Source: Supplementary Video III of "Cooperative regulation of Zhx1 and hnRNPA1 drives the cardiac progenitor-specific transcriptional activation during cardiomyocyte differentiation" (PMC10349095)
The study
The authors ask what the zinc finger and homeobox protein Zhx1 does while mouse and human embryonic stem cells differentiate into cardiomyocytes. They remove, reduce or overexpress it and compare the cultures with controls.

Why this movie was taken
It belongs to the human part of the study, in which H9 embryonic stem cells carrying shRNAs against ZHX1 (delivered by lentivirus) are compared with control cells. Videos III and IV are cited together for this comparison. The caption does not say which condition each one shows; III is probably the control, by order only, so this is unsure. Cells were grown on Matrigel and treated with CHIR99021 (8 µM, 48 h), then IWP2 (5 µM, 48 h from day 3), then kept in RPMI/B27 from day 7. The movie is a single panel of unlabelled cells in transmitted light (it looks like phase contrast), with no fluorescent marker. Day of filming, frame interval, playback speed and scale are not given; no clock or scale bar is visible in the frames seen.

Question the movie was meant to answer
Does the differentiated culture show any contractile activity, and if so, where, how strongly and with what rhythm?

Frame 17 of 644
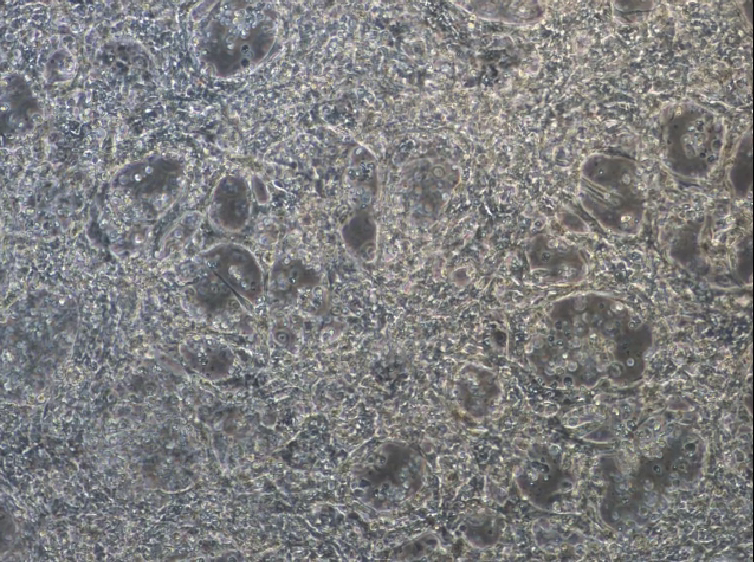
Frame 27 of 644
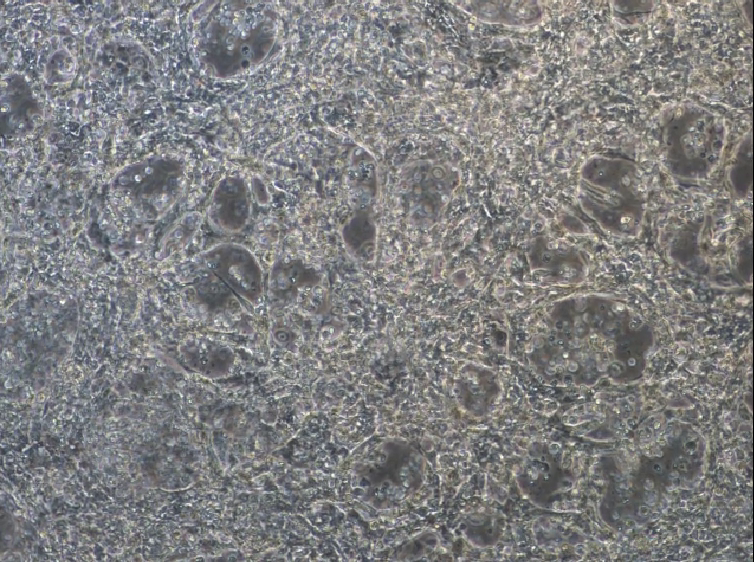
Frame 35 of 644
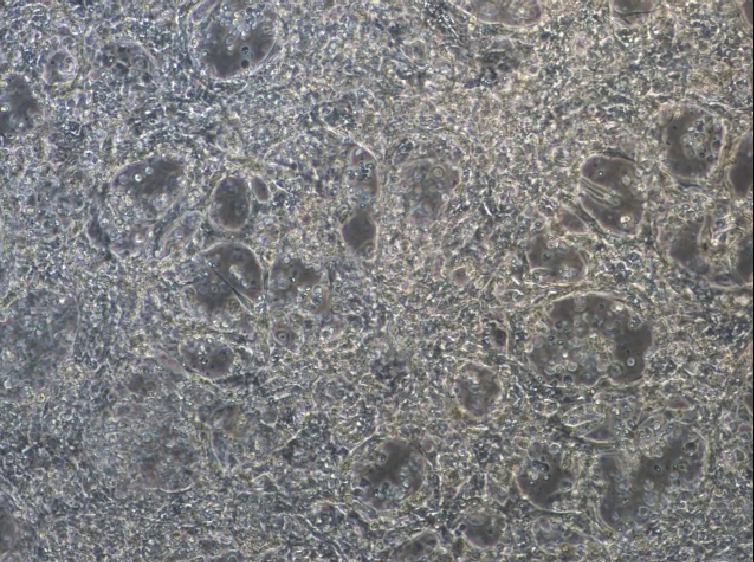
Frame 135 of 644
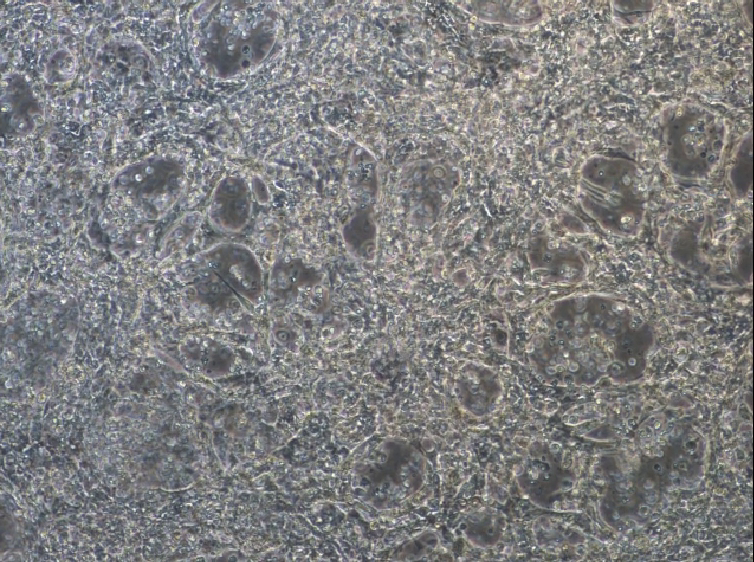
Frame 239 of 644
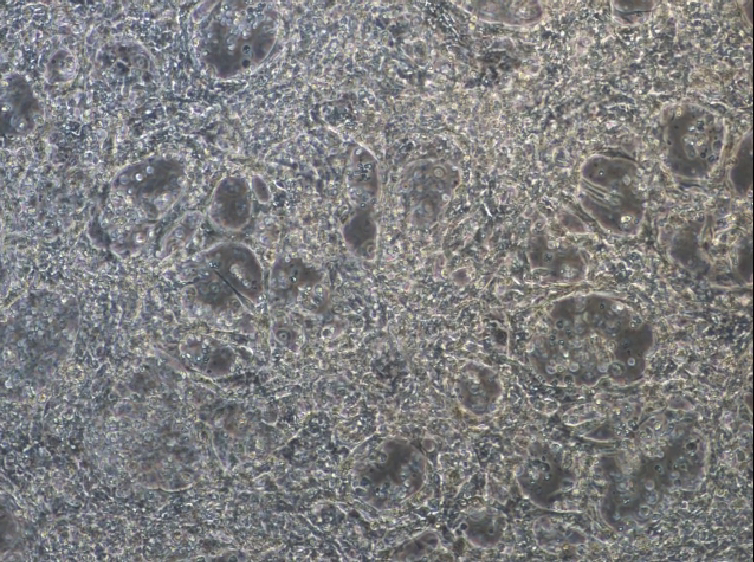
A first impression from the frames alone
Loose bright material crosses the small gap in one direction, advancing beat by beat, and stops at the opposite rim. Seen: in the kymograph a bright streak climbs through the dark gap from about frame 17. It carries a sawtooth with the beat period, levels off from about frame 514, and ends beside the rim nearest the straight-cord gap. The surrounding rims show the same sawtooth but return after each beat. In the stills the half of the gap farther from the dark cluster goes from mottled to clear while bright bodies line the far rim. Inference: the asymmetric beat may work as a ratchet or small pump that moves loose cells or fluid through cavities in the sheet. Steady medium flow or convection with the beat superimposed would look similar. Active crawling is unlikely if playback is real time, but this is unproven. Directed transport by a beating sheet is not part of the study's question.

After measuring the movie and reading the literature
Beating heart-cell sheet shifts particles along narrow path
In one dish of beating human stem-cell-derived cells, small loose bodies travel one way along a single narrow curved path, jumping forward and sliding partly back with every beat, while the tissue around them only moves to and fro; whether the beat itself causes the net travel was not tested.

First, what is missing: nobody stopped the beat, added beads or focused through the culture, and this is one path in one movie of five. The motion is seen; its cause is untested.

A sheet of beating human cells appears to move loose material along itself. The streak noted by the first reader is part of a longer stream of small bright bodies on one curved band 20-30 px wide, which comes from below the gap, passes a tissue ridge, crosses the gap and slows near its upper side. Most of the remaining field returns to its place after each beat, so general drift of the medium is unlikely.

To avoid choosing only forward movers, bodies in the band were detected automatically and linked from beat to beat. Of 236 links, 162 went forward, 67 stayed and 7 went back. Control strips had few objects (39 links: 4 forward, none back). Four bodies followed by hand moved forward 3.6-5.4 px and back 2.0-3.9 px per beat, gaining 1.15-1.45 px; forward exceeded backward in 42 of 43 beats.

The adjacent tissue does not simply carry them. In the laboratory frame they swing 3 to 5 times as far as the sheet beside them, and ahead of it, in 43 of 43 beats. Flow squeezed from elsewhere is the natural reading, but it is inferred.

A steady leak with the beat laid over it is the main rival. In the quiet phase the bodies show no forward drift, -0.048 +/- 0.039 px, while an artificial leak added to the same data was recovered at 0.174 px. This favours the beat, at about 60%. Recoil could cancel a leak, and a passage open only during the beat would also mimic pumping.

Some results went against the reading. A block-displacement test found no net motion above threshold, correlation flow was inconsistent in the crowded middle, and a drifting patch in Video IV could not be judged smooth or stepped. The other four movies show no such stream, and only IV is the same human system.

The passages and figures seen (1, 2, 3, 6) say nothing of transport; Supplementary Fig. S3 was not available. The nearest paper opened, a review of valveless biological pumps, covers tubes built on purpose. What remains new is an unplanned example in a flat culture: a new case of a known kind.

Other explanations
1) A pressure difference or leak through the same passage with the beat superimposed. For: net gain has one sign in nearly all links. Against: quiet-phase displacement is -0.048 +/- 0.039 px where a uniform leak of the mean speed would give about 0.23, recovered as 0.174 when injected; P1 gained almost nothing in its first two steps and then 1-2 px/beat. Not excluded: elastic recoil in the quiet phase could cancel a leak, and a passage that opens only during the beat would let a leak pass only then. About 30%.
2) Convection of the medium over the sheet. Against: one narrow curved band only. I no longer use Video IV as a smooth-drift contrast. About 3%.
3) Active crawling. Against: shared beat-locked reversals of 2-4 px. About 2%.
4) Video artefact from repeated camera images or compression. Against: strokes of several px both ways; slow sub-pixel sheet motion is still visible in the quiet phase, so small motion is not simply frozen. About 2%.
5) Focus change or registration error. Against: the same steps in raw laboratory-frame kymographs. About 2%.
6) Bodies standing still while the sheet slides beneath them. Rejected: they swing more than the sheet in 43 of 43 beats.

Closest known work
Nearest opened: PMC8842681 (passages), review of valveless pumps from biological parts. Same: rhythmic contraction of a compliant tube gives flow that reverses within each beat yet has a mean; rat cardiomyocytes on a decellularised tube gave very low mean flow. Differs: tubes built on purpose.
PMC4048602 (passages): zebrafish proepicardial cells float free and attach to the heart; the role of heartbeat-driven pericardial fluid motion is disputed. Differs: open cavity in vivo.
PMC9715615 (passages): human cardiomyocyte and endothelial co-differentiation with chambers; the passages returned show no luminal transport.
Openings only: PMC9409458, PMC5753120, PMC8169938 (valveless pumping), PMC9773542 (chambered organoids), PMC7308311 (arterial pulsation gives oscillation without directional pumping).
Left as new: net stepwise transport along an unplanned path in a flat human cardiomyocyte culture, one case. Ten searches found none; they match titles and abstracts of open papers only.

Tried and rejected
Block displacement between beats: no window above 1.5 px/beat; crowded bodies over static texture probably hold the peak at zero, and the loss of correlation revealed the band instead. Correlation flow along the path: net values changed size and sign with median subtraction in the middle of the path, and control strips gave spurious net values up to about 1.7 px/beat, so it is not used for net speed. Hand-chosen tracks risked picking only forward movers, so an unselected linking test was added. The centroid tracker was insensitive to an injected slow leak (mean -0.03 to +0.23 px by track), so the quiet-phase conclusion uses patch correlation instead. Low-correlation spots in I and II were rejected as repeats. The earlier statement that the Video IV patch drifts smoothly is withdrawn. P5 was too short; P4 and P3 become the same body.

